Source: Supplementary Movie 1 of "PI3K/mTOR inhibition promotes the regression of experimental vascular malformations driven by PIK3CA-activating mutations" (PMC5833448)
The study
The authors use retroviruses to express wild-type or activated PIK3CA (E545K or H1047R) in primary human umbilical vein endothelial cells (HUVEC), alongside mouse models, and test what the mutations do and how drugs against the pathway act.

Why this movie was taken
It is the empty-vector control in a set of four; the others show wild-type PIK3CA, E545K and H1047R. Two fields are shown side by side, both stimulated with VEGF-A: left without drug, right with BEZ235, a dual PI3K/mTOR inhibitor. The doses for this movie are not stated. Images are greyscale transmitted light (apparently phase contrast), with no fluorescent marker. The printed clock runs from 0 to 59.75 h over 240 frames, about 15 min apart. Scale bars 200 µm.

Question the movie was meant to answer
How do the number, shape, size and fate of control endothelial cells change over time with and without BEZ235?

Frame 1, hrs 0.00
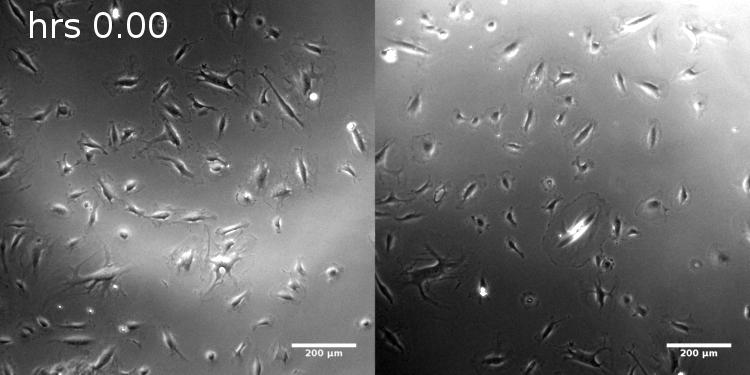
These control HUVEC are sparse and still subconfluent, a state in which endothelial cells have room to spread, crawl and divide before contact with neighbours restrains them. They carry only empty vector, so any PI3K signalling should come from their own, unmutated enzymes. From other work, VEGF-A activates VEGFR2, which recruits class I PI3K (mainly p110α, the PIK3CA product, in endothelium). The PIP3 it makes drives Akt and mTORC1, supporting survival, protein synthesis and cell growth, and helps Rac build lamellipodia. BEZ235 blocks both PI3K and mTOR; in HUVEC it stops VEGF-induced Akt phosphorylation and inhibits VEGF-induced migration (PMC3348043).

At time zero both fields hold mostly separate cells, many spindle-shaped with a thick body around the nucleus, others stellate, with a few short chains in the untreated field. Some have thin, spread margins; one very large cell in the BEZ235 field is ringed by a broad, flat lamella, and large branched cells occur in both, so size varies from the outset. A few round, bright cells could be dividing, poorly attached or dying; one frame cannot tell. The lowest quarter of the BEZ235 panel, about 300 µm, holds the same cells as the top of the untreated panel. The panels are therefore adjoining fields that share cells, and a difference between them cannot be credited to the drug.

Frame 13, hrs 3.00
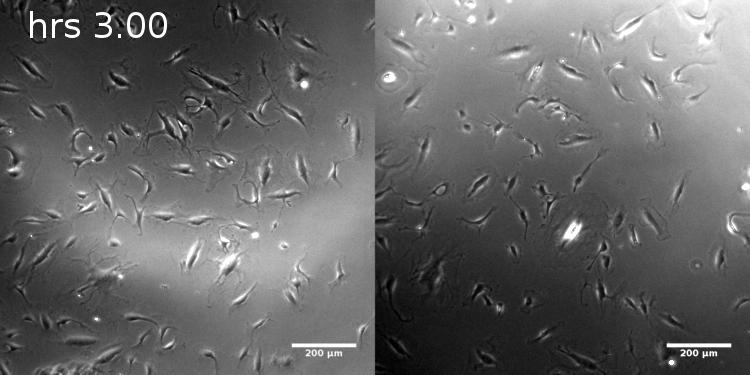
Both populations are now crawling actively, and some cells are dividing. Many compact cells have stretched into crescents, comma shapes or long-tailed forms, as expected when Rac-driven actin pushes out a curved lamella while myosin pulls in the rear. Several small rounded cells flattened and elongated within 1-2 h, so at least some of those queried at time zero were incompletely spread rather than dying.

In the untreated field three cells divide. Each passes from a spread shape to a sphere, stays round for about an hour or less, and cleaves between 2.0 and 3.0 h: one at the left edge is a sphere at 2.0 h, a doublet at 2.5 h and two re-spreading cells at 3.0 h, and two others do the same near the crowded upper group. In the BEZ235 field a spindle rounds by 0.75 h, is two bodies by 1.25 h and a pair of crescents by 2.0 h. All four must have been in G2 or mitosis almost from the start, so they say nothing about later cell-cycle entry. Neither field shows clear loss of cells. Because the two panels share cells, divisions and crescents on the right are not evidence that these processes resist the drug.

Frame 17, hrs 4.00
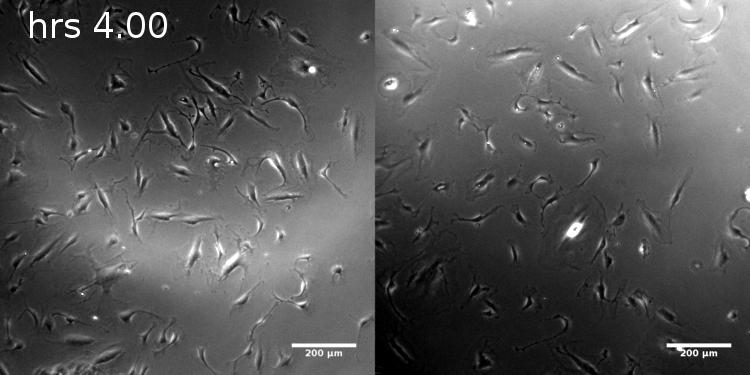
The cells keep crawling, and the clearest change is polarised elongation: the front advances while the rear stays stuck. In the untreated field, one compact spindle first separates into a thick body and an anchored foot, then curves its front into a hook-shaped lamella and roughly doubles its length as the tail thins. Nearby spindles bend into broad crescents within 30-60 min. Rear adhesions are probably releasing more slowly than actin drives the front.

The hooked cell near the bottom of the BEZ235 field is this same cell, seen again in the strip the panels share, so it is not a second example and cannot show motility persisting in drug. Cells above that strip crawl just as freely. In other work BEZ235 inhibits VEGF-induced HUVEC migration (PMC3348043), but free crawling here cannot tell whether drug is absent, incomplete or bypassed by PI3K-independent signals.

One rounded untreated cell loses its round shape by 3.5 h and appears to re-spread, possibly after dividing. A BEZ235-treated cell has rounded by 4.0 h, its fate still open. Neither field shows a clear shift in number or size.

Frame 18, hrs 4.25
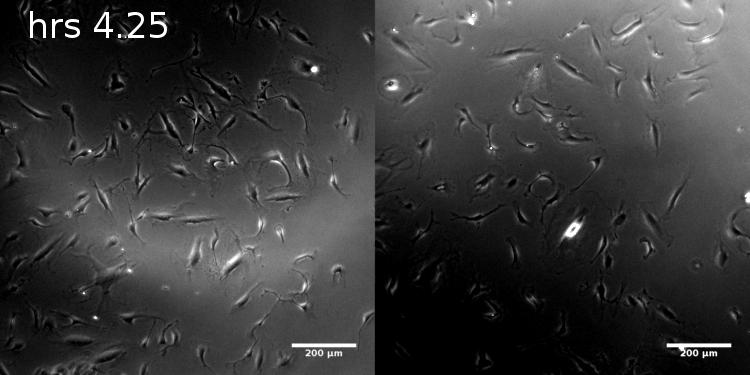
Over these 15 minutes the cells keep remodelling quickly at single-cell scale, with no clear change in number or size. In the untreated field, a bent cell with a long tail pulls in much of that tail and straightens while its opposite process lengthens. This fits rear adhesions letting go under myosin tension, perhaps with a change of direction. A compact neighbour develops a rounded front and short tail, and a hooked cell widens its arc.

In the BEZ235 field, a compact cell stretches into a crescent, and a small rounded cell becomes comma-shaped, which suggests re-spreading rather than death. Fainter cells in its darkened lower part are not evidence of detachment; those lowest cells also appear, more clearly, at the top of the untreated field.

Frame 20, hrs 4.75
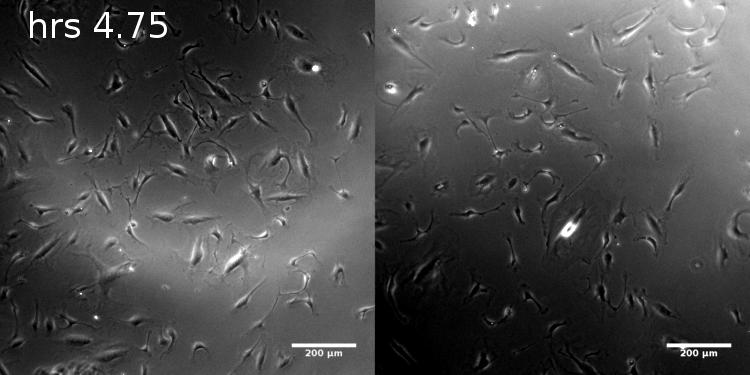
The cells are mainly letting go of old contacts and re-polarising. In the untreated field, two spindles that lay end to end pull apart, and a cell with a long process shortens within 15 minutes into a small bright body that stays compact. Retraction of a released tail, early mitotic rounding or detachment could each explain it.

In the BEZ235 field, an arched cell and a spindle that together enclosed a ring move apart. The arch narrows and the spindle straightens, trailing a long tail. If drug is present there, it has not stopped protrusion or myosin-driven retraction.

Lower down, a bright angular cell becomes two lobes, then a linked pair of crescents. This suggests late cytokinesis, with daughters crawling apart, although two touching cells remain possible. The pair lies in the strip that seems to repeat the top of the untreated field, where the cell arrangement still matches, so it says nothing about drug effect. Cell number and size show no clear trend.

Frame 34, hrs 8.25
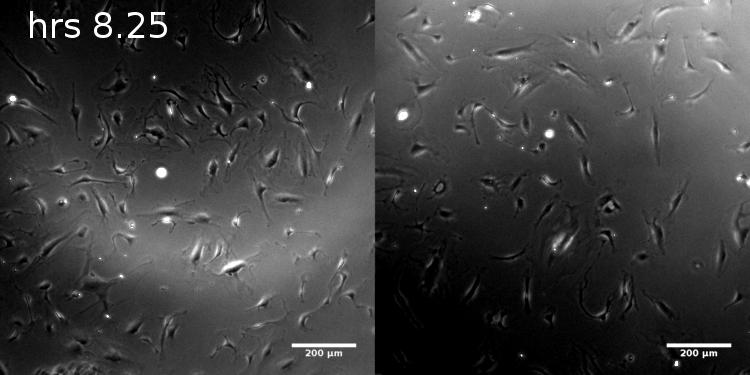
Several cells in both fields now round up, and at least one completes division, so cell-cycle progression continues alongside migration. Near the lower edge of the untreated field, a spread cell becomes a sphere by 6.75 h, cleaves into two by 7.5 h, and both daughters are flattening by 7.75-8.25 h: under an hour from rounding to cytokinesis. Above it, a spindle that barely moved until 7.0 h became a smooth, bright sphere by 7.75 h and remains round. This abrupt change fits mitosis, when cells release adhesions and stiffen their actomyosin cortex, though this cell has not yet cleaved.

In the BEZ235 field, a broadly spread cell contracts into a bright sphere while keeping a thin, flat margin around it, and a nearby spindle rounds within 15 minutes. A third cell, round at 7.25-7.75 h, breaks up into separate dark, flattening bodies by 8.25 h, probably daughters, though a neighbour touching it makes the count uncertain. Any of these could have entered S/G2 earlier, so they do not test G1 arrest.

Smaller cells repeatedly change shape while larger spindles stay put. A U-shaped cell and its neighbour again appear in both panels, in the shared strip. Neither field shows a clear net change in number.

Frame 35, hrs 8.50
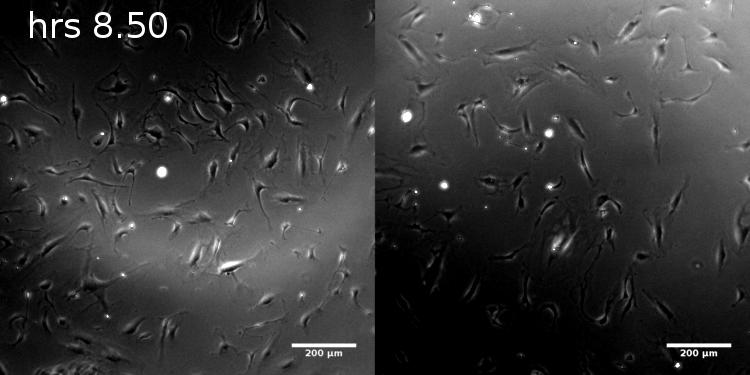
Both populations keep entering a rounded state while the interphase cells around them crawl. The large untreated sphere has now been round for at least 45 minutes without cleaving or blebbing, which suits a cell still in mitosis, perhaps waiting on chromosome alignment, but does not rule out detachment. Near the dense group above it, a bright, narrow cell body becomes compact and round. In the BEZ235 field, a rimmed oval cell, outside the strip that appears repeated, becomes a bright sphere within 15 minutes. Such fast contraction suggests cortical actomyosin tightening for mitosis, although early death is possible. The earlier BEZ235 spheres persist, and no new division is clear.

Elsewhere in the untreated field, a compact cell arches its front and draws out a long tail, while a knob at the end of a spindle opens into a curved lamella. Their protrusive fronts thus reorganise within minutes. Total number and typical size show no clear change.

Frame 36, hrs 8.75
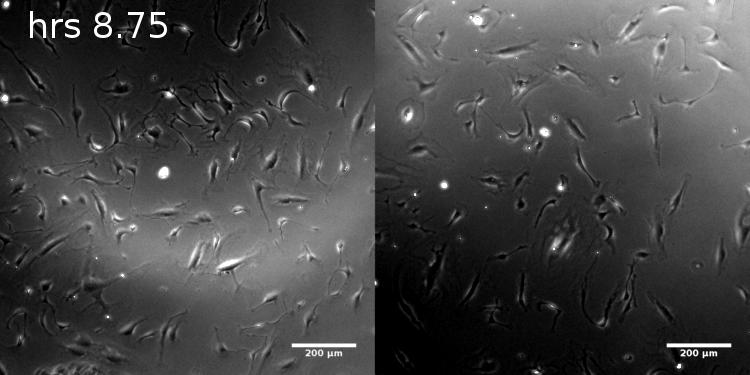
Some rounded cells now leave the spherical state, while neighbouring interphase cells shorten or re-polarise. The large untreated sphere, round for about an hour, becomes slightly oval. This could be anaphase elongation before cleavage, but no furrow or second daughter is visible, so cortical blebbing remains possible.

In the BEZ235 field, one large sphere becomes an oval body inside a thin, flat margin. It is probably re-forming adhesions and spreading, which argues against detachment or death, although two daughters cannot be seen. A second sphere turns irregular and a third stays round.

Nearby, a three-pointed cell draws in its arms to become a short spindle, and a teardrop-shaped cell loses most of its tail, as when actomyosin contraction pulls in released adhesions. A curved cell becomes bipolar. The branched and hooked cells near the bottom lie in the apparently repeated strip, where a seam makes their shapes unreliable. Neither number nor typical size changes clearly.

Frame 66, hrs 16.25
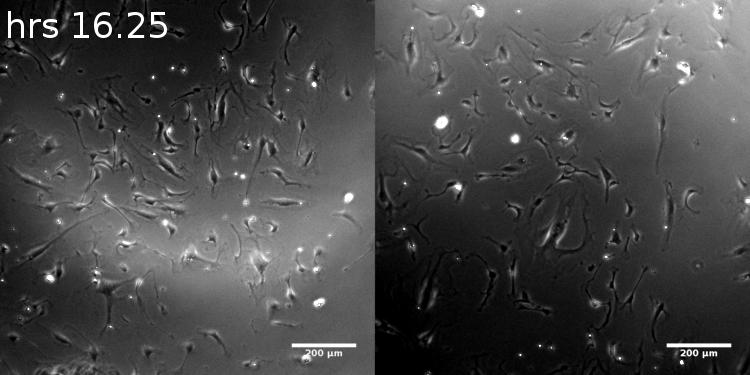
Division is the main fate of rounded cells through these hours. The large untreated sphere cleaves at 9.0 h, about 75 minutes after rounding, leaving two daughters that separate and crawl off as crescents by 10.0 h. Three more untreated spheres split into two by 10.0, 12.25 and 12.75 h, and BEZ235 spheres do so at 9.0, 10.0 and 11.75 h. The course is stereotyped: a spread cell rounds within 15 minutes, stays round for about an hour, and gives two small, dark daughters that soon spread, as expected of unhindered mitosis.

Other rounded cells follow different courses. In the BEZ235 field one sphere formed at 8.5 h stays round for about six hours without cleaving, far too long for this normal course; mitotic arrest, poor adhesion or dying are possible. A larger cell, ringed by a thin flat lamella, repeatedly bulges into a sphere and flattens again to a dome. It usually keeps that margin, so it is probably attached and cycling in contractility rather than detaching.

Crawling has loosened the dense untreated cluster, and small, bright bodies are more frequent, suggesting some fragmentation or death. Cells are nevertheless more numerous than at the start in both panels, by up to about a quarter, so births exceed losses so far.

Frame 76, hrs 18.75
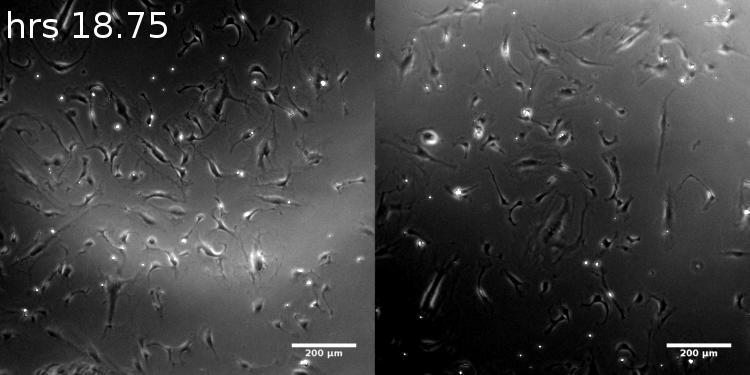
Several cells divide almost together, in both panels. In the untreated field three spheres cleave between 16.5 and 17.0 h, each after roughly 30-75 minutes of rounding. One leaves a row of small dark cells; another shows two bodies at 17.0 h that separate by 18.25 h and lie end to end as a dumbbell at 18.75 h, daughters that have touched again or still share a thin bridge.

In the BEZ235 field, a sphere turns oval at 17.0 h, is two dark bodies by 17.25 h, and the daughters crawl apart by 17.75 h. A neighbouring spindle contracts at 17.75 h, is a sphere by 18.0 h and elongated with a second body beside it by 18.75 h, probably entering cytokinesis. Nearby, a chain of touching cells comes apart.

Rounding is not always mitosis. The large lamella-ringed BEZ235 cell shows two bright bars at 17.0 h, like a furrow, but is one spread cell by 17.5 h and a dome again by 18.25 h, so it did not divide. An oval cell seen in both panels at 16.5-17.0 h, in the shared strip, re-spreads as a single cell by 17.5 h.

Numbers now stand up to about a quarter above the start in both panels.

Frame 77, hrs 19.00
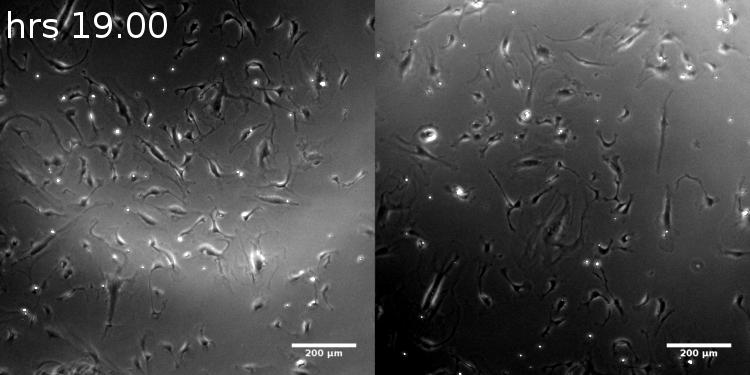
Division and rapid re-polarisation continue together. In the BEZ235 field, the cell that rounded at 18.0 h and became lobed by 18.75 h is no longer a bright body. Small, dark, flatter cells occupy its place, so it has divided about an hour after rounding, although crowded neighbours make each daughter's identity uncertain. The large dark-centred ring beside it persists with only a slight change of outline. It was a single spread cell at 17.5 h, so it is more likely a dome-shaped, attached cell than one in mitosis.

Just below, a long, thin cell and a crescent-shaped neighbour meet, probably a passing contact. A bright cell with two arms draws them in, consistent with actomyosin contraction. Further down, a spindle gathers its body into an oval while a thin tail still joins it to a dark foot, as if rear adhesions hold; another narrows at its waist. Those lower cells lie in the shared strip, so they say nothing about drug effect. Large, spread cells barely move, and number shows no further change over these 15 minutes.

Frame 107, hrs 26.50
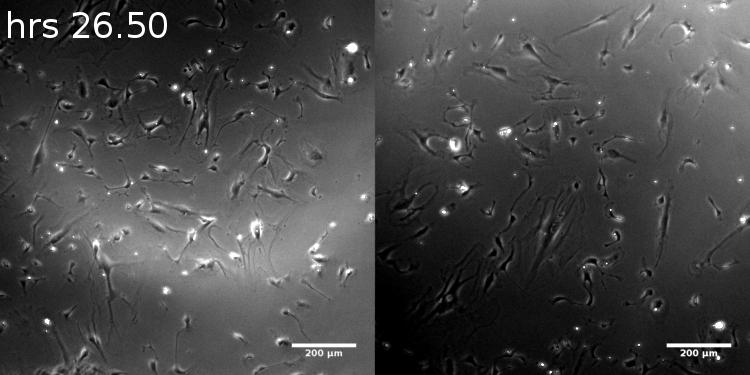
The population reaches its fullest so far, and persistent cells increasingly stretch out, many settling into end-to-end contact. Cells number about a tenth to a third more than at the start in both panels, depending on how small bright bodies are counted. Cells still round up, but none followed here clearly yields two daughters after about 19 h, so the earlier wave of division has probably ebbed.

In the untreated field, a spindle in the upper centre keeps its thick body, then by 25.25-26.5 h grows into a very long cell with several processes, probably as adhesions mature and hold its ends. Below it, cells draw apart into a gap while others line up in strands, which fits contact-guided migration.

In the BEZ235 field, the huge central cell becomes better defined, with long parallel ridges that may be folds or stress-fibre bundles; spread area is not the same as biomass. The ring-shaped cell flattens by 21.5-22.75 h, is a bright sphere at 24.0 h, a spread cell at 25.25 h and rounded again at 26.5 h. It is one cell changing repeatedly between contracted and spread states, not a dying one.

A bright sphere with a smaller companion appears in both panels at 26.5 h, again in the shared strip.

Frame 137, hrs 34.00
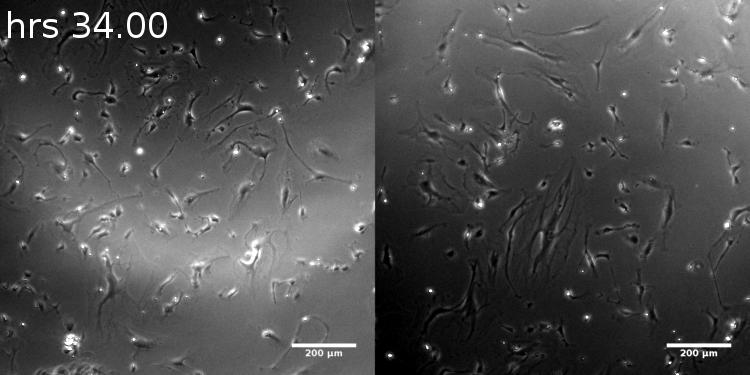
The cells keep switching between firmly anchored, stretched states and fast retraction, while numbers stop rising and no rounded cell followed here clearly divides. In the BEZ235 field, a fan-shaped cell slowly narrows and by 31.5 h holds a long, thin process. Between 32.75 and 34.0 h it pulls in to a compact, curved body, as when end adhesions fail under actomyosin tension. The huge ridged cell nearby stays spread, so adhesion strength differs from cell to cell.

The bright BEZ235 sphere seen at 26.5 h shows two parallel bright bars by 27.75 h but is one cell with a broad lamella from 28.0 to 29.5 h. It rounds again at 30.5 h and is flat by 31.5 h, so the bars were probably its thick edges rather than daughters. Another round, mottled cell has kept nearly the same place since about 18 h and is still round at 34.0 h. That is far beyond mitosis; a poorly spread, damaged or dying cell fits better.

In the untreated field, the very long upper cell loses its clear outline among smaller, granular bodies. A bright, granular clump near the lower edge lasts from 30.25 h, probably dying cells or their remains. Without new divisions, such losses would now begin to tell.

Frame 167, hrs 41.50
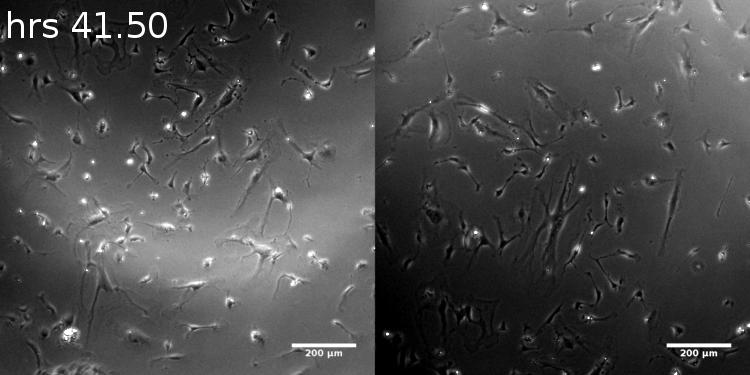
Long-lived cells are now remodelling slowly into branched, anchored shapes while their small neighbours keep crawling. In the untreated field, a large, bright, curled cell at 34.0 h narrows by 35.25 h, then becomes stellate by about 39 h and stays spread, probably re-adhering rather than dying. A stationary large cell with a long tail extends further thin arms by 40.25 h. The granular clump below it persists without spreading, which favours dead or dying cells.

In the BEZ235 field, the huge ridged cell gradually resolves into an X. Margin between its arms has probably retracted while their adhesions hold, although overlapping cells could look similar. A large lamella-ringed cell, apparently the one that has rounded and re-spread since the first day, opens as a dome at 36.0 h, narrows to a bright half-moon by 37.5 h and is a dome again at 40.5 h. The mottled round cell brightens to a sphere at 38.0 h, and by 39.25 h a dark body and a bright one lie there; its fate is unclear.

A large branched cell lower down flattens into a thin, scalloped sheet, but it lies in the strip shared with the untreated field, so this cannot be attributed to drug. Numbers are no longer rising and have begun to slip.

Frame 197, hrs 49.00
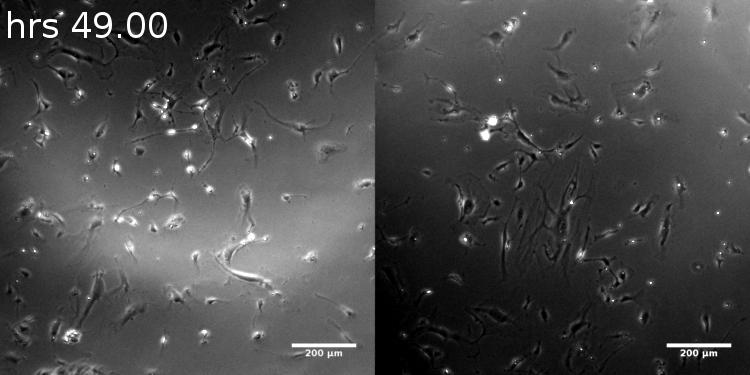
Adhesive state is changing sharply in a few large cells while the populations shrink slowly. In the BEZ235 field, the large cell that has repeatedly rounded and re-spread becomes a sphere at 43.0 h, spreads briefly by 43.5 h, and is a very bright sphere again by 43.75-44.0 h. This time it stays round. A dark, flat cell touching it withdraws, and at 46.5 h a second bright lobe appears in that place; by 49.0 h two bright bodies lie apart. Together they cover about twice the area of the first sphere, more than its two daughters should, so the neighbour has probably rounded up against it. Division is less likely, and neither body has spread. The X-shaped cell keeps its arms, and a thin spindle settles parallel to it, probably by contact guidance.

In the untreated field, the large stellate cell loses several arms from 46.5 to 47.75 h, then sweeps into a thick-edged crescent by 49.0 h. Contraction and re-polarisation support its being alive. The granular clump still does not spread. Matching curved cells persist in the shared strip.

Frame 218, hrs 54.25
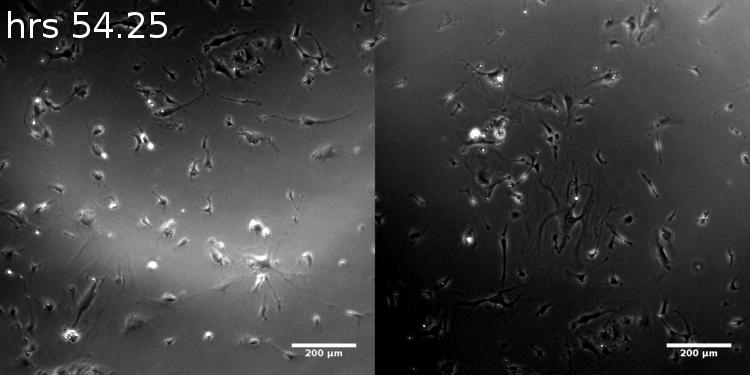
Adhesion and contraction keep reshaping the surviving cells while numbers fall back. In the untreated field, the large crescent cell loses its sweeping edge by 50.0-50.75 h, and by 53.5 h a stellate cell with long, thin arms occupies that area. If it is the same cell, it has lost its polarity and re-anchored at several sites. Elsewhere, thin strands joining small bodies persist to 50.75 h and are gone by 51.5 h, leaving compact cells. Stretched tethers probably released, though late cytokinetic bridges are possible. The granular clump remains unspread.

In the BEZ235 field, the two bright bodies stay rounded for five more hours. One is still a smooth sphere at 54.25 h while the other has become mottled. Daughters earlier in the movie re-spread within an hour or so, so these are more likely two cells that have lost adhesion, one perhaps dying, than the products of a division. The X-shaped cell stays spread but its arms curve.

Cells gather into an oval nest by 53.5 h, but it lies in the shared strip and so is seen in both panels; it cannot be a drug effect.

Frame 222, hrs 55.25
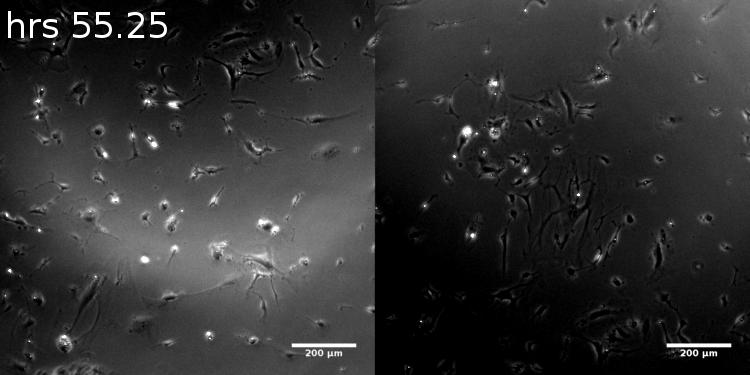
The surviving cells are losing anchorage by several routes, while number shows no clear change over this hour. In the BEZ235 field, a small cell crawls away from a fixed foot, drawing its tail into a fine thread by 54.75 h. By 55.0 h the thread is gone and the cell is compact. Its rear adhesion evidently held longer than the rest of the cell, until the tether either broke or released under myosin tension; a small dark remnant near the old foot favours breakage.

Not far away, the flattened process beneath the two bright bodies steadily withdraws from under the mottled one and becomes a short tail hanging from the smooth sphere. It may be the sphere's own attachment or a separate flat cell crawling beneath it. Neither body re-spreads, which fits two cells that have lost adhesion or are dying better than recent daughters.

A branched cell lower down loses its long arm, but within the shared strip. Untreated cells also change shape quickly, one arching within 30 minutes, while the stellate cell stays anchored and the granular clump unspread.

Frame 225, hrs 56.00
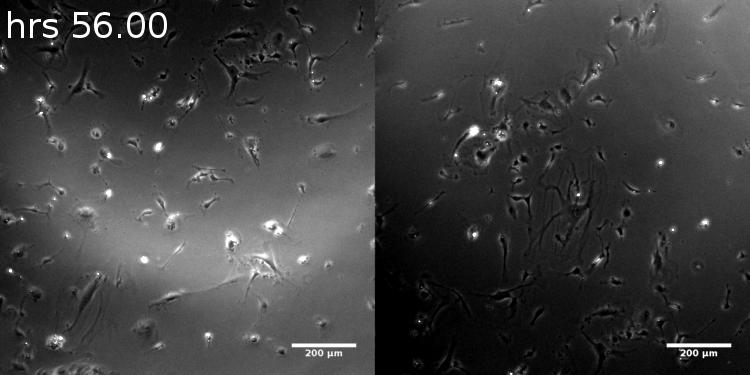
The cells mainly retract and re-polarise, each within 15-45 minutes. In the untreated field, a round body with a tail stretches into a thin spindle by 55.75 h, so it was alive and its rounding reversible. Two compact neighbours also elongate, one into a crescent. Higher up, a curved cell draws in its long process and re-forms as a wedge with a tapered end, probably through myosin pulling in released adhesions as another front takes over. The granular body beside the stellate cell shifts and becomes rounder and brighter by 56.0 h, which suggests weakening adhesion, perhaps before death, while the stellate cell holds its anchors.

In the BEZ235 field, a long, curved, dark cell body meets the smooth sphere from 55.75 h. It could be the sphere's own process or a separate crescent-shaped cell lying under it, so it does not show whether the sphere is attached; its mottled partner stays unspread. The oval nest loosens into compact cells in both panels, within the shared strip. Number shows no clear change.

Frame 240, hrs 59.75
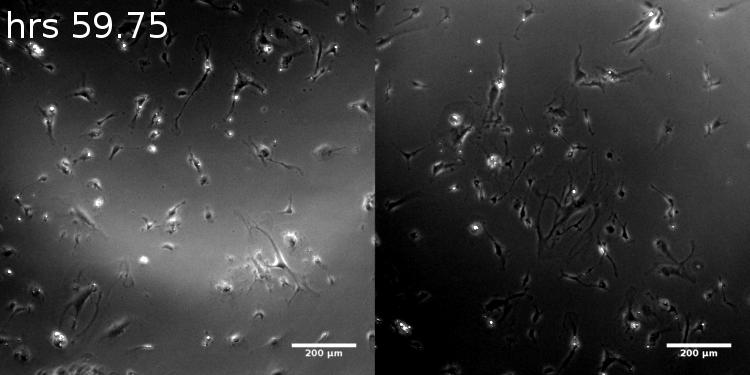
Cells are still remodelling as the movie ends, and the population is back near its starting size. In the untreated field, a spindle draws out into a very long, tapered cell that holds its anchors, while a stellate cell sweeps into a crescent by 57.25 h, then becomes branched and finally compact. A bright sphere gains thin processes from 57.25 h that change direction, either its own tethers or neighbours crawling past. The long-tailed cell beside the large stellate cell loses its extension between 58.0 and 58.5 h, consistent with adhesion release and contraction.

In the BEZ235 field, the dark elongated cell separates from the smooth sphere by 58.0 h, so it was a neighbour and not the sphere's process. A faint margin surrounds the sphere's position at 59.75 h, possibly late spreading; its mottled partner stays rounded.

A bright clump appears abruptly at 57.0 h in the shared strip, and so in both panels, then becomes granular: dying cells or settled debris. The shared strip leaves BEZ235's effect on number, shape, size and fate unresolved here.

